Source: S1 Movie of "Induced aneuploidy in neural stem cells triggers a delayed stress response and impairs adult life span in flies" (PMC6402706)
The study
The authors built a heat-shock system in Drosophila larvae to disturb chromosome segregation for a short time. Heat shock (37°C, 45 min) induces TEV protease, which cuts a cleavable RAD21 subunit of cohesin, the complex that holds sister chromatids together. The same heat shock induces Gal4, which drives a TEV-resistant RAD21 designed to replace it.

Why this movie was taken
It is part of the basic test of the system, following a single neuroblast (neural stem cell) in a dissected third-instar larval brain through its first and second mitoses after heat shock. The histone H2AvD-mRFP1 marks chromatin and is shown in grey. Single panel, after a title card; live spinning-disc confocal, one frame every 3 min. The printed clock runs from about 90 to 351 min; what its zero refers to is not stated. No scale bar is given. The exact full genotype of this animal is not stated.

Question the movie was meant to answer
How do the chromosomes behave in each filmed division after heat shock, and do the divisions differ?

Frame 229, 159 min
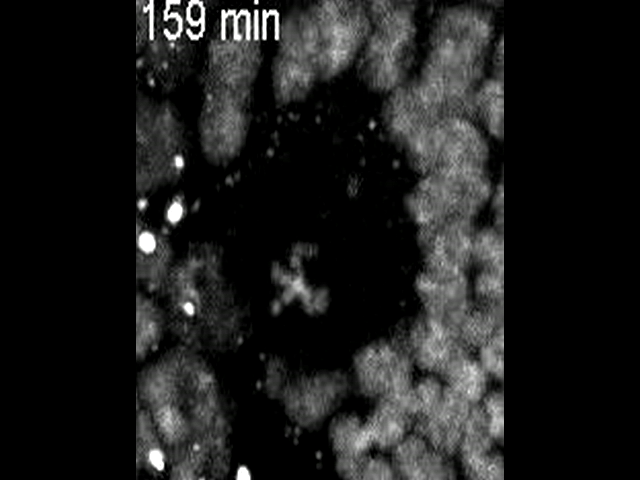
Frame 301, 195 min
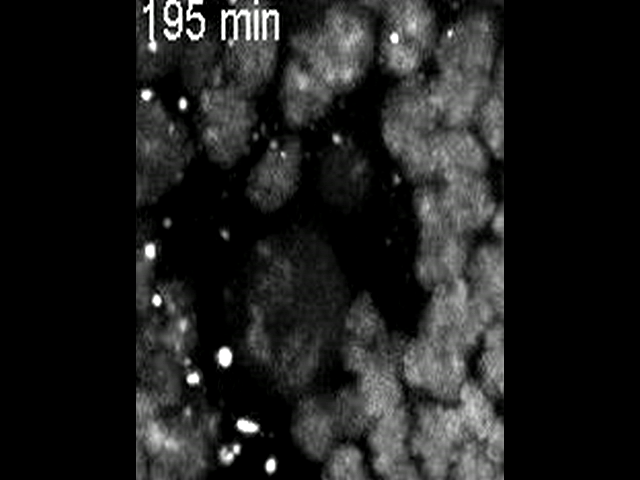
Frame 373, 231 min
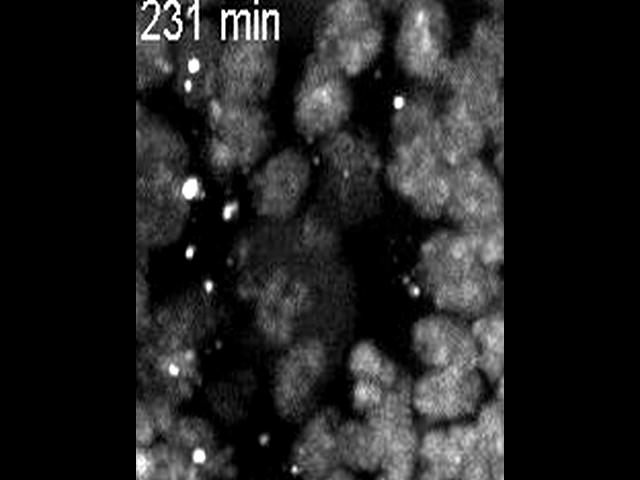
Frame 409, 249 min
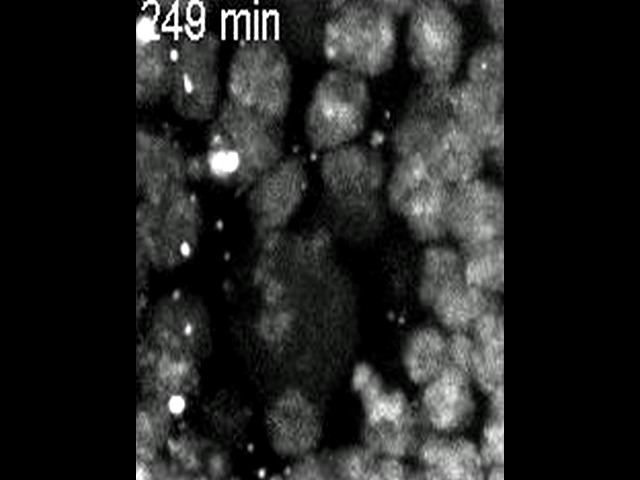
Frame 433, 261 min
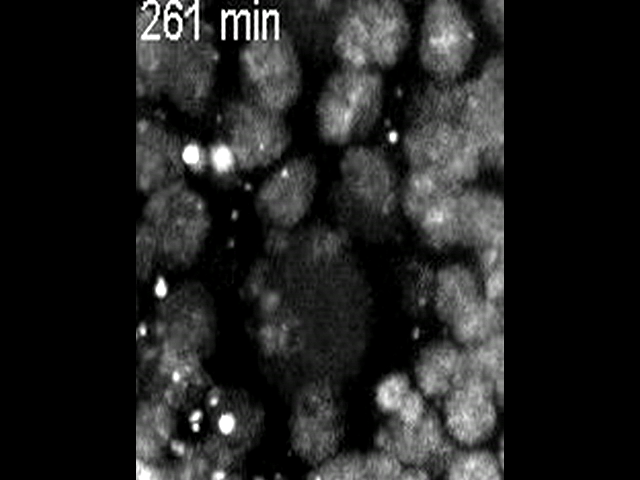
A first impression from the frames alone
Division axis appears to turn by a large angle between consecutive divisions. Seen: on leaving the first mitosis (159-165 min) the main chromatin mass moves away from a faint distant patch, and a faint nucleus appears by 174-177 min on that patch's side. In the second mitosis the two sets part almost at right angles to that line; I judge by eye roughly 70 degrees in the image plane. Established: neuroblasts normally keep nearly the same axis over successive divisions, set by apical polarity and the centrosome retained there. Inference: a 50-min arrest, collapse of chromatin to one pole, or a long interphase may erase the remembered axis. This would be a cell-polarity consequence of a chromosome error. Rotation of the cell or tissue, or misidentifying the first daughter, could mimic it.

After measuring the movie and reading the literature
Stem cell's division axis turn is unproven
In one fly neural stem cell the second division seems to point 50 to 65 degrees away from the first, but the first daughter's birth is never seen, and five of seven other treated stem cells changed by 35 degrees or less, with the other two hard to measure.

The test that would settle this, 3D imaging with membrane, centrosome or apical markers beside a heat-shocked control without TEV, cannot be run on these files. What follows concerns one cell and a small comparison.

A larval neuroblast normally buds its small daughters from nearly the same side in successive cycles. The first reader suggested that this memory fails after cohesin cleavage because two filmed divisions differ by about 70 deg.

The second division is clear: the plate stands upright and the sets part horizontally, 2 deg from the image x axis. The first is not. The cell leaves a roughly 50-min arrest and one chromatin mass moves down-left, but no sister mass is seen at 159-168 min. Two weak cues place the daughter at upper right: the reversed retreat of the main mass (50-59 deg) and a faint nucleus there from about 174 min (62-69 deg). Other nuclei appear at about 95 and -60 deg. The second daughter, a positive control, is brilliant at birth; the candidate is several times dimmer and brightens later, as a nucleus drifting into focus would, though few chromosomes could also make it dim. The movie jumps in position and contrast at 156-159 min, where the axis would be read. Neighbours rotate only about 8 deg, so rotation does not remove the difference. A change of 50-67 deg exists only if the candidate is the daughter, which is not shown.

In the whole-lobe movie, 0 of 5 readable neuroblasts changed by more than 35 deg (2, 20, 24, 30, 35). Only two of these have late, well-separated sets at both divisions. Against my reading, a dim sixth cell gave 59 deg, a seventh may have tilted towards the optical axis, and in two of three cells the first change exceeded the next (30 then 15, 24 then 7; the third 2 then 14). The paper's Fig 2A neuroblast keeps nearly one axis through three divisions by eye. These values overlap those of unperturbed neuroblasts in PMC6138640 (24 +/- 15 deg in 3D), where large deviations follow a displaced daughter; here no such displacement was shown. Comparing 2D with 3D is approximate.

The source text, Figs 2 and 4 and S1, S4 and S5 Figs do not measure division axis. Seen: a horizontal second axis and a partial retreat in the first. Untested: the first axis itself, and any cause. Loss of axis memory through cohesin loss is not supported, though five cells cannot exclude a rare event. If the turn is real, ordinary, already described variation is the likelier reason.

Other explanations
1. Real turn within known variation, including following a displaced last-born daughter: about 36%. For: PMC6138640 gives 24 +/- 15 deg in unperturbed cells, its most misaligned cases explained by daughter movement. Against: 50-67 deg is well above that mean, and nuclei in the candidate's region still lie about 53-62 deg from horizontal at 318 min (by eye, identity not secure), so no shift of the daughter to the new axis was shown.

2. Real turn caused by cohesin loss, the long arrest or aneuploidy: about 8%; untested. For: this cell's arrest of roughly 50 min, and S2 cells A and D plus the first-larger-than-second trend in 2 of 3 cells, all weak. Against: 5 of 5 readable S2 cells changed by 2-35 deg; the Fig 2A cell keeps nearly one axis (by eye).

3. Tissue rotation alone: about 2%. Against: about 8 deg.

4. Projection alone: about 4%. If both axes tilted the same way by 30-45 deg, an image-plane 62 deg would be about 53-43 deg in 3D (my geometry, no z data). The second plate looks edge-on, which leaves little room; if only the first axis tilts, the 3D angle is larger.

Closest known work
PMC6138640 (Loyer and Januschke 2018; opened) is nearest. Same: consecutive divisions of larval neuroblasts in cultured brains. Axis change 24 +/- 15 deg (n=37) or 18 +/- 14 (n=35) without ablation; 36 +/- 20 after last-born daughter ablation; 33 +/- 26 in sas4; 59 +/- 14 in nine misoriented second divisions. Highly misaligned unperturbed divisions follow a moved daughter. Differs: 3D, membrane and polarity markers, no cohesin loss. Left as new: only the untested link to cohesin loss.
PMC2828920 (tried from memory; not in the collection).
PMC6168270 (not opened): cohesin decay; abstract does not mention axis.
PMC4660220 (not opened): checkpoint in aurA and sas-4 neuroblasts; abstract does not mention axis memory.
Seven searches found no paper on axis memory after cohesin cleavage.

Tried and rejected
Chromatid-scatter PCA as first-spindle axis: not reproducible. Tissue rotation: about 8 deg. Automated track of the candidate daughter: rejected after frame 367, it switches nuclei. Backward track to its birth: slid onto bright right-hand neighbours. Neighbour-nucleus aspect in the main movie: too few objects (all). S2 cells B, E, G, K, M: no usable pair; C and N not montaged. S2 D (59 deg) and A (face-on second plate): unreliable, but reported, as neither supports a small change. Candidate S2 cells were chosen by eye and seeds placed by eye; S2 angles were not corrected for rotation or pixel aspect (h/w about 1.1).

